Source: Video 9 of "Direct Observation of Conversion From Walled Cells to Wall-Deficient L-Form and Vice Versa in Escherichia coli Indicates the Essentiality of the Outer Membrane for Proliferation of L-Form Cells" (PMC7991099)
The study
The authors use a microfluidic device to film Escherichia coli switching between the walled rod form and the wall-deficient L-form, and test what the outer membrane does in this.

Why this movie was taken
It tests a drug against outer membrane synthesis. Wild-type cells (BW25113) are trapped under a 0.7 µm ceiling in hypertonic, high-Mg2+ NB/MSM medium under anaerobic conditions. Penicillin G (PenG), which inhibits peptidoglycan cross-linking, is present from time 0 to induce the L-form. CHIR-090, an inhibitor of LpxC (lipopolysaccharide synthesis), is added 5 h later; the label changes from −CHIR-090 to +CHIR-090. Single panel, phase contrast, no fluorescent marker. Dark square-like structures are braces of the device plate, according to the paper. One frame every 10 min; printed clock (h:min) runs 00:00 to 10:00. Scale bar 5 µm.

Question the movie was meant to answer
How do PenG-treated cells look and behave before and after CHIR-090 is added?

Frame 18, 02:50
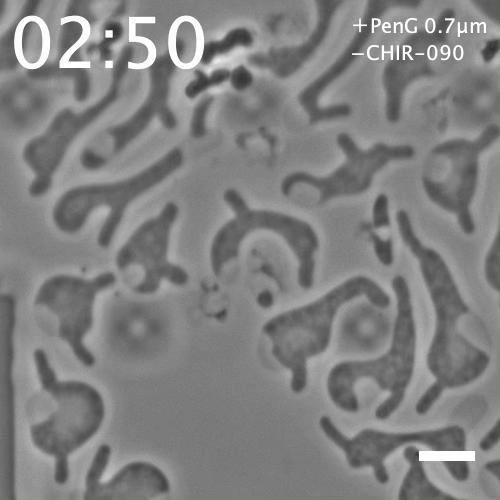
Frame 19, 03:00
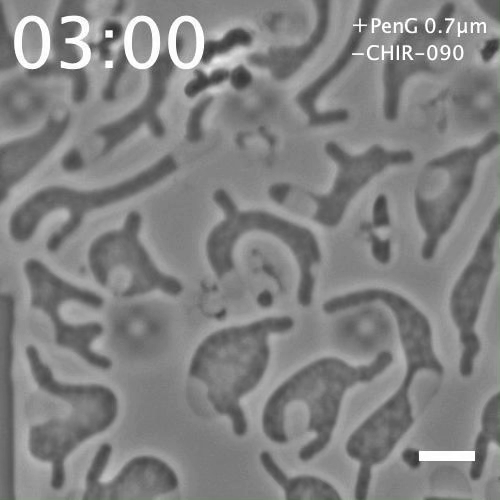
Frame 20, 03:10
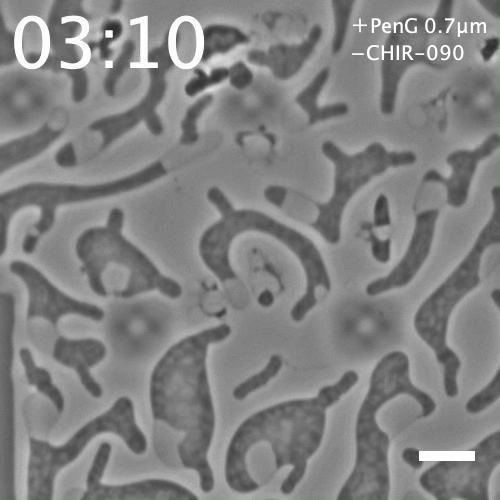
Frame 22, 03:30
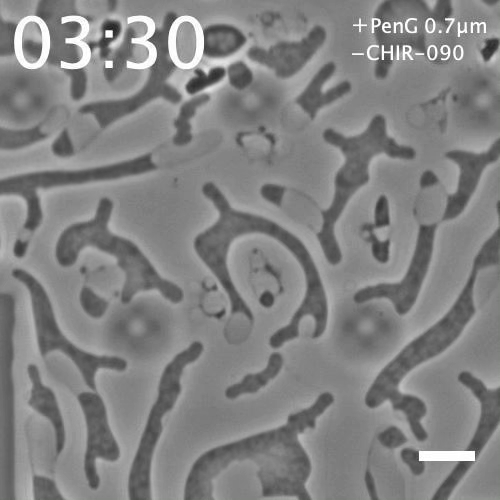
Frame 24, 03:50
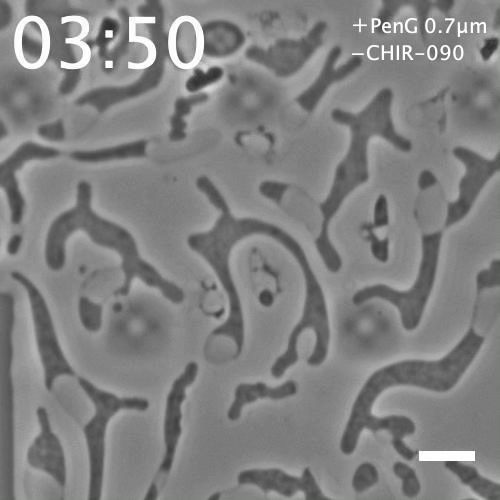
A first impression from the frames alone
Two cytoplasms parted at about 02:40 appear to become one again by about 05:40 at the shared sleeve. Seen: the forked cell's arm is severed by 02:40, with a pale outlined sleeve left between the fragment and the body. The fragment's lower end stays against the sleeve for hours and a thin stalk joins them at 04:50. By 05:20 both dense pieces sit side by side on the same end of the sleeve, and by 05:40 they look like one notched body with a single tip on it. Inference: the sleeve may have kept both pieces in one outer membrane and brought their inner membranes together, so they re-fused about three hours after scission. Fragmentation would then be reversible until the outer membrane also divides. The notes recorded two lobes becoming continuous here but did not link this to the earlier break. Overlap or tight contact below phase resolution could look the same, and a thread too thin to see may have persisted throughout.

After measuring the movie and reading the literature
Split wall-less bacteria appear to rejoin
In three wall-less E. coli cells, two in this movie and one in another, pieces of cytoplasm that had looked separate beside an empty membrane pouch came together and looked like one body again, but whether their membranes fused and their contents mixed was not tested.

What cannot be tested comes first: these are phase-contrast movies at ten-minute intervals, so neither membrane fusion, mixing of contents, nor a shared outer membrane can be shown, and I have no rate for unrelated cells that merely touch.

E. coli stripped of its wall by penicillin grows as an amoeboid L-form wrapped in two membranes. Can a cytoplasm that has split inside that wrapping become one again? In three cells it looks so.

In Movie 9 a forked cell is continuous until 02:30. At 02:40 its arm is cut off beside a pale pouch, which I take to be empty outer membrane. The body is later cut again, leaving a middle piece; arm and middle piece keep touching the pouch. The darkest path between them, with 0 for cytoplasm and 1 for background, was at or above 1.0 in all usable frames from 02:40 to 05:20, then 0.01 at 05:30 and 0.07 at 05:40 (two readings void). The join is as grey as the pieces, with no line across it. The first reader's event is real; the 04:50 'stalk' is only a tail into the pouch.

In a second cell of the movie a gap from 04:10 to 05:40 (0.94-1.41) falls to 0.44 and then below zero, and the cell rounds up as one body. In one Movie 7 cell, lobes around one pouch join from 04:30 to 05:00, before polymyxin, and a visible boundary disappears.

Several results limit this. By eye, only 2 of 6 followed pouch-sharing pairs in Movie 9 rejoined while intact; four did not. So a shared pouch is not sufficient. The measure reads 'joined' in Movie 7 while a boundary is still visible, and one lobe pair there reads apart again at frame 34 (1.12), perhaps through a clipped box. Values just below 1 in the second cell and in Movie 7 allow a persisting thread. Only 1 of 5 other movies gave a case, though those searches were weak. Both Movie 9 joins follow the CHIR-090 switch, so swelling may help; the Movie 7 cell shows only that the drug is not required.

My preferred reading is re-fusion of inner membranes inside a common outer membrane (about 0.55). A thread too fine to see is the main rival (0.27), then contact without fusion (0.15).

The paper describes cytoplasm dividing within an intact outer membrane but not rejoining, and Fig. 5C skips these times. Induced fusion of different single-membrane L-forms is known (PMC9430406). The reverse of a division, in a double-membraned L-form, is what I did not find. Two-colour photoconversion with membrane labels would decide.

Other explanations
1) A cytoplasmic thread below resolution persisted and re-widened, so there was never true scission: about 0.27. For: 0.94 at frames 26-27 (second cell), 0.75-0.90 at 23-25 (Movie 7), where full separation of the arm lasts only frames 26-27. Against: the main case stays at background or brighter in all usable frames 17-33, though a halo can hide a fine thread.
2) Tight contact of two intact compartments, no fusion: about 0.15. For: no content marker; my measure reads joined on contact in Movie 7 frame 28; the other lobe pair reads 1.12 at frame 34. Against: flat profile without a line in the main case (100-104); one-body rounding of the second cell; loss of a visible boundary in Movie 7.
3) Overlap in projection: <0.03; the junction is no darker than the pieces, under a 0.7 um ceiling.
4) One piece came from another cell: <0.03 for the main case, followed frame by frame.
5) Plasmolysis and recovery at the medium switch: unlikely for the main case, whose gap opened 2.5 h earlier; fits the brief bite in the right arm of the second cell, frames 31-34.

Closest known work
Nearest opened: PMC7991099 (the source): cytoplasm divides inside an intact outer membrane in E. coli L-forms. What is left as new is the reverse step, rejoining of pieces already apart, seen in 3 cells.
PMC9430406 (opened, passages): fusion of genetically marked L-forms of an antibiotic producer by PEG, centrifugation or lipopeptides, about 1 in 10^5 with 10% PEG; fusants viable. Same: wall-less bacterial membranes can fuse, with proof of mixing that is absent here. Differs: induced, between strains, no outer membrane, not a reversed division.
PMC5123018 (opened, passages): Listeria L-forms with pearling and transient links to the mother; no re-fusion passage found. Supports the thread rival.
PMC13074047 (opened, passages): stalks joining dividing NC-7 E. coli L-forms; outer membrane and periplasm present; no rejoining in passages read. Also supports the thread rival.
PMC3368840 and PMC10963365: search results only, not opened.
Ten searches (36-38 and the paired calls) cover titles and abstracts of open papers; older plasmolysis and spheroplast literature may be missed.

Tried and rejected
Automated merge detection was too noisy for rates: it flagged passing cells, braces, labels and debris. The stricter version gave three hits in Movie 9, of which one was the main case, and missed the second case.
Lower-left pouch, frames 44-50: not counted, the bodies wrinkle and break up as they meet. Two-legged cell whose cleft disappears at frame 38: one continuous cell closing a cleft before lysis, not counted.
CHIR-090 as a requirement: rejected by the one Movie 7 cell; as a helper it remains open.
Void or contrary readings in Movie 7: arm-body frame 22 void (seed on background); body-lobe frame 32 (-1.44) unstable because the pale cytoplasm is close to background; body-lobe frame 34 reads 1.12, apart, possibly because the fixed measuring box cuts the lower bend of the cell there (not re-run).
Not done: fusion rate of unrelated touching cells; full pouch inventory in every movie.

